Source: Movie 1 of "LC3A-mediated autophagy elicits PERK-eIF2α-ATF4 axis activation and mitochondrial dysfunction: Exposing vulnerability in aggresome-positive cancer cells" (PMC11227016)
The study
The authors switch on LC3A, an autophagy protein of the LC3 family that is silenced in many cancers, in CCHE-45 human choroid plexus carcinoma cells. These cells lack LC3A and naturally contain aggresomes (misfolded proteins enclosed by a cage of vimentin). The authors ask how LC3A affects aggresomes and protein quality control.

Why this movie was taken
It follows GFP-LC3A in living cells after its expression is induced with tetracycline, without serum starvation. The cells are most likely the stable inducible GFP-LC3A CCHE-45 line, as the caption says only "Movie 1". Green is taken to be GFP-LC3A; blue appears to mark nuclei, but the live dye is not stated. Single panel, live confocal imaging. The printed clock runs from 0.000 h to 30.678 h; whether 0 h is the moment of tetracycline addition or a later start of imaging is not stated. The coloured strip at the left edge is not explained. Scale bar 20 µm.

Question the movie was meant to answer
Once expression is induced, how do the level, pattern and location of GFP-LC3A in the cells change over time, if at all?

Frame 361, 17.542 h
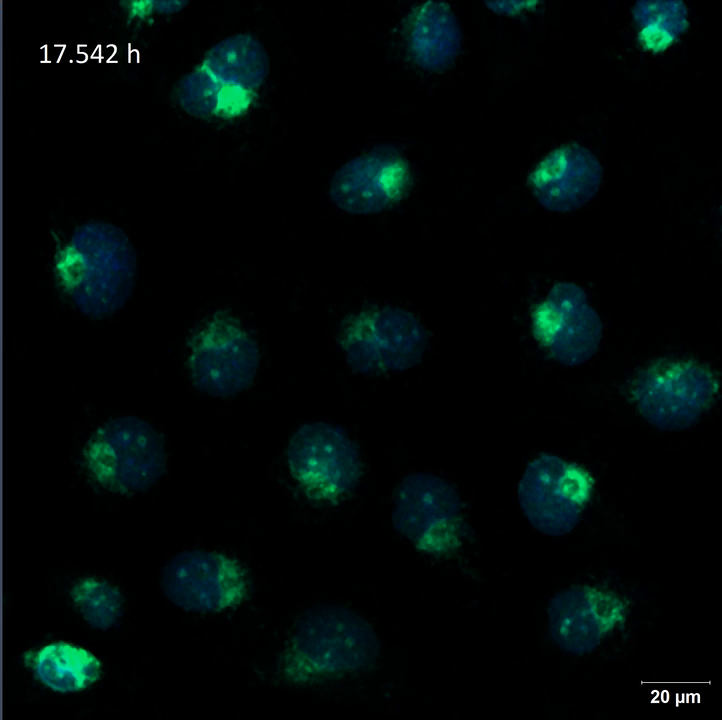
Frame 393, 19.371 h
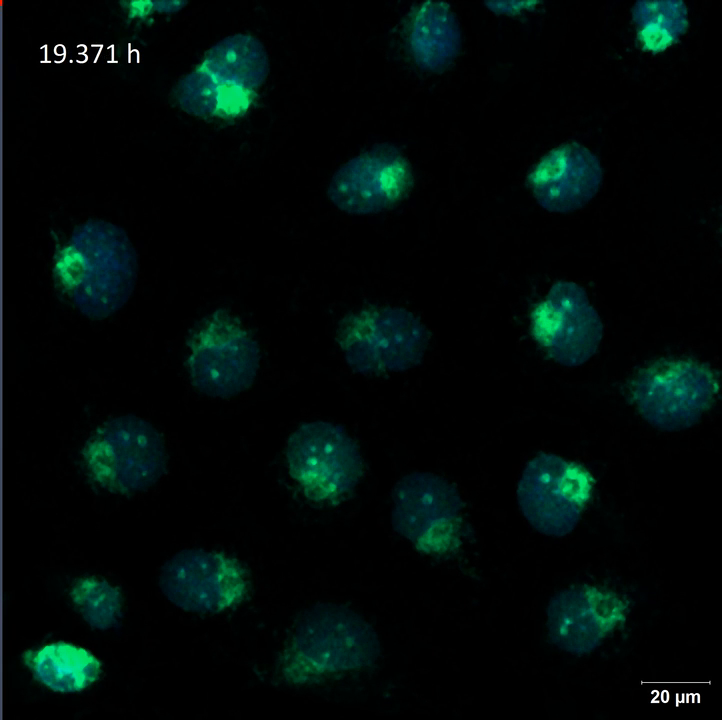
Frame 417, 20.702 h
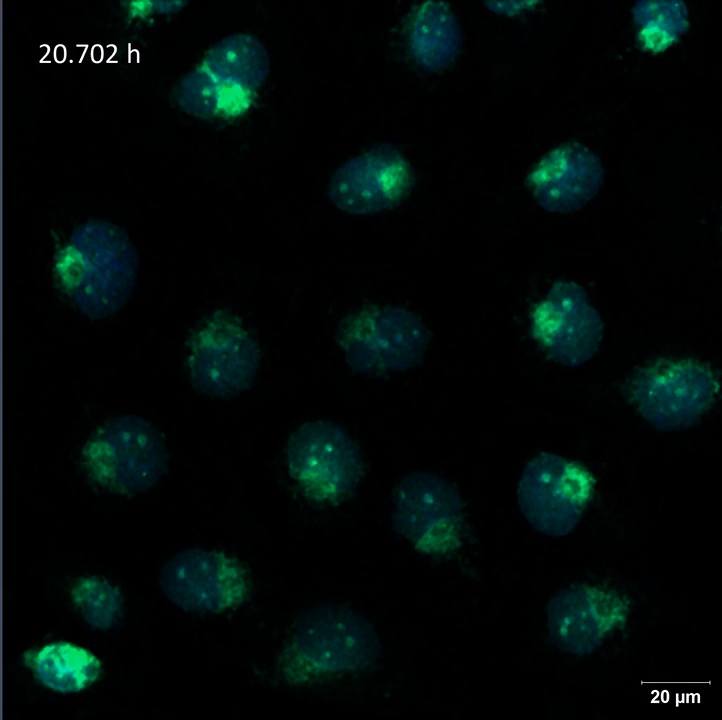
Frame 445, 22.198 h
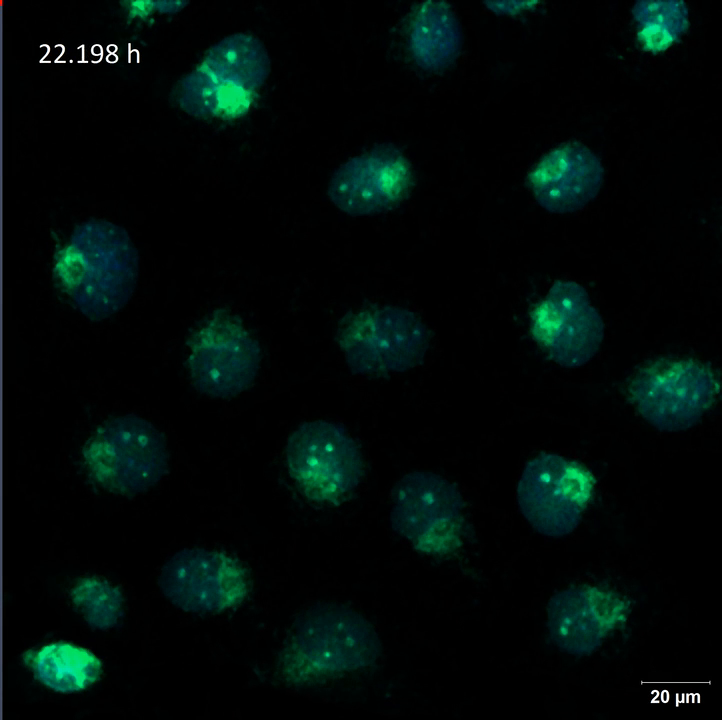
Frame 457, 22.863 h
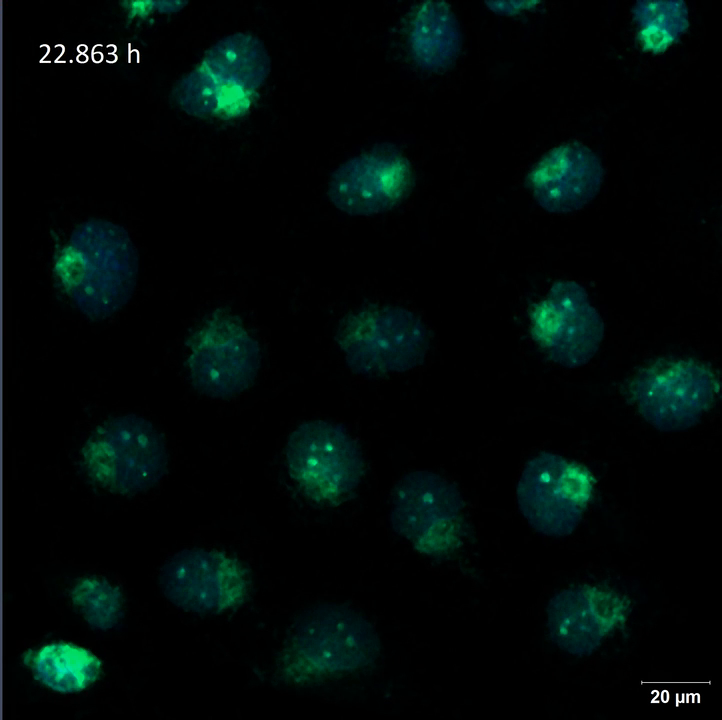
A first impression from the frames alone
Nuclear foci become compact, bright bodies late in the record, as in a nucleolar stress or nucleolar protein-storage response. Frames: faint foci become rounder, sharper and apparently larger, faster after about 25 h, while the collars blur and dim. The foci keep their places, as fixed nuclear bodies would. Established: stressed nucleoli round up, the nucleolus can hold misfolded proteins when quality control is overloaded, and nuclear EGFP-LC3 has been linked to the nucleolus in other cells, although staining in other cancer lines found LC3A absent from nucleoli. Inference: if the signal is GFP-LC3A, aggresome-bearing cells may have a second, nucleolar site for LC3A or its cargo. Dye binding to RNA, DNA-dye photoproducts, blooming near saturation and focus drift are serious alternatives.

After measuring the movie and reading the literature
Fixed nuclear spots brighten without growing
In 15 strikingly motionless tumour cells, a subset of small green spots already present in each nucleus grows brighter over 30 hours while the cytoplasmic green collar fades, but the spots do not measurably enlarge and nothing shows that they are nucleoli or stores of misfolded protein.

What cannot be tested comes first: this paper supplies no uninduced, GFP-only or dye-only movie and no nucleolar marker, so neither the identity of the nuclear spots nor the cause of their brightening can be shown.

What is seen is narrower than the first reader wrote. In 15 measured cells, small green spots lie in the nucleus while a green collar sits beside it. I first traced 40 spots chosen at the end; 39 gained contrast over their surroundings between 9.6 and 27.5 h, with at least one in all 15 nuclei. That choice is biased. Choosing spots at 9.6 h instead, only 48 of 106 faint peaks gained (random points 28 of 90). Among distinct peaks away from the nuclear rim, 32 of 43 and, more strictly, 24 of 29 gained. So a subset brightens. Their median contrast went from 36 at 9.6 h to 123 at 27.5 h, faster after about 21 h.

They do not grow. Area at half maximum is unchanged (0.92, n=30, P=0.23), and the same measure detects a 10% wider spot in 38 of 40 simulated cases. Rounding depends on the interval. They are not late-born: 35 of 40 are detectable by 2.6 h.

They are not shown to be nucleoli. Only 3 of 21 testable spots lie in the darkest DNA quartile and 10 of 21 in the brightest. Out-of-focus DNA weakens this, so nucleoli are not excluded, but the evidence leans away from them.

Collar green fell and nucleoplasm green rose in 15 of 15 cells. A shift of GFP-LC3A into the nucleus is the simplest reading, but it is inferred. Against it, collars are partly clipped, and nucleoplasm green tracks dye loss (rho 0.68) more than collar green (0.54). Dye converted in place is disfavoured because late green lacks chromatin texture; released dye is not excluded.

The cells barely move for 30 printed hours, and the texture of 10 collars persists for 8 h, whereas Movie 2 puncta reshuffle in minutes (zoom differs). Arrested or dying cells, or a wrong clock unit, would fit. Movie 2 shows one stable nuclear spot and does not repeat the change.

The paper already reports late nuclear GFP-LC3A in this movie. LC3 in nuclei, LC3B in nucleoli and LC3 in PML bodies are published, with LC3A absent from nucleoli. What is left as new is a fixed-size subset of spots gaining signal: modest, one movie, mechanism untested.

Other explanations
1. Nucleolar stress or a nucleolar misfolded-protein store, as proposed: about 7%. For: a few fixed round bodies per nucleus; one or two appear to sit in ringed DNA holes; the paper shows PERK/eIF2a stress. Against: no growth with a measure that detects it; rounding interval-dependent; only 3 of 21 testable foci lie in the darkest DNA quartile of their nucleus (chance 23%, P=0.45) and 10 of 21 in the brightest; core/ring DNA not below random (P=0.41 and 0.12). Out-of-focus DNA limits these tests.
2. Photoconverted or released DNA dye: about 25%. For: unmixed blue falls 43.6 to 9.6 as green rises; late nucleoplasm green tracks blue loss over 14 cells (rho 0.68, P=0.007); foci lean, not significantly, to DNA-rich places (P=0.052). Against: late green lacks chromatin texture (median r 0.02; blue-to-blue control 0.83), so dye converted in place is disfavoured, released dye is not; collar loss is not explained.
3. Focus drift or display gain alone: about 10%. For: shared jumps and late sharpening. Against: collars and nucleoplasm move oppositely in 15 of 15 cells, constant focus size.
4. Other or mixed: about 13%.
Within the best explanation (identity of the bodies, not added to the total): PML or p62 bodies, for: LC3 seen in PML bodies, against: no marker, and about 1.7 µm FWHM is large; ordinary nucleolar or RNA affinity, for: LC3B in nucleoli, against: LC3A was nucleolus-negative and the hole tests above.

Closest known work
Nearest: the source, PMC11227016 (opened by keyword), which already reports late nuclear GFP-LC3A in this movie. Left as new: that part of it sits in pre-existing spots that gain contrast without growing.
PMC4574774 (opened by keyword): endogenous LC3A nuclear in all lines tested and absent from nucleoli, LC3B in nucleoli; fixed cells.
PMC4242537 (opened by keyword): LC3 partly in PML nuclear bodies; other cells, no time course.
PMC2843706 (opened by keyword): EGFP-LC3 enriched in the nucleus, slow exchange, not stably bound to immobile structures; no match for nucleoli or nuclear bodies.
PMC6881480 (opened by keyword): nucleolar sequestration under stress; not LC3A.
PMC6392149 (opened by keyword): Hoechst conversion gives false green.
PMC5556083 (opened by keyword): CCHE-45 and LC3A silencing; no nuclear LC3A foci in passages found.
PMC7603224 (opened by keyword): no match for nucleoli.
Not opened: PMC12751070, PMC8931120. A recalled paper on nuclear LC3 and the nucleolus was not found and remains a lead.

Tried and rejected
Selection at the end of the movie: biased; redone at frame 217, which narrowed the claim from all foci to a subset. Growth: none, with a working positive control. Nucleolus by DNA holes: not supported, three tests, none significant (a first version in a check failed on missing values and is not used). Dye converted in place on DNA: predicted texture absent. Focus drift alone: no steady edge trend, but late jumps remain. Repeated frames: about 200 distinct images in 597 frames; no large splice seen. Colour bleed: displayed green adds about 0.46 of itself to blue, so blue was unmixed; late blue at bright foci is unreliable. Wrong clock unit: suspected because cells barely move; cannot be decided.

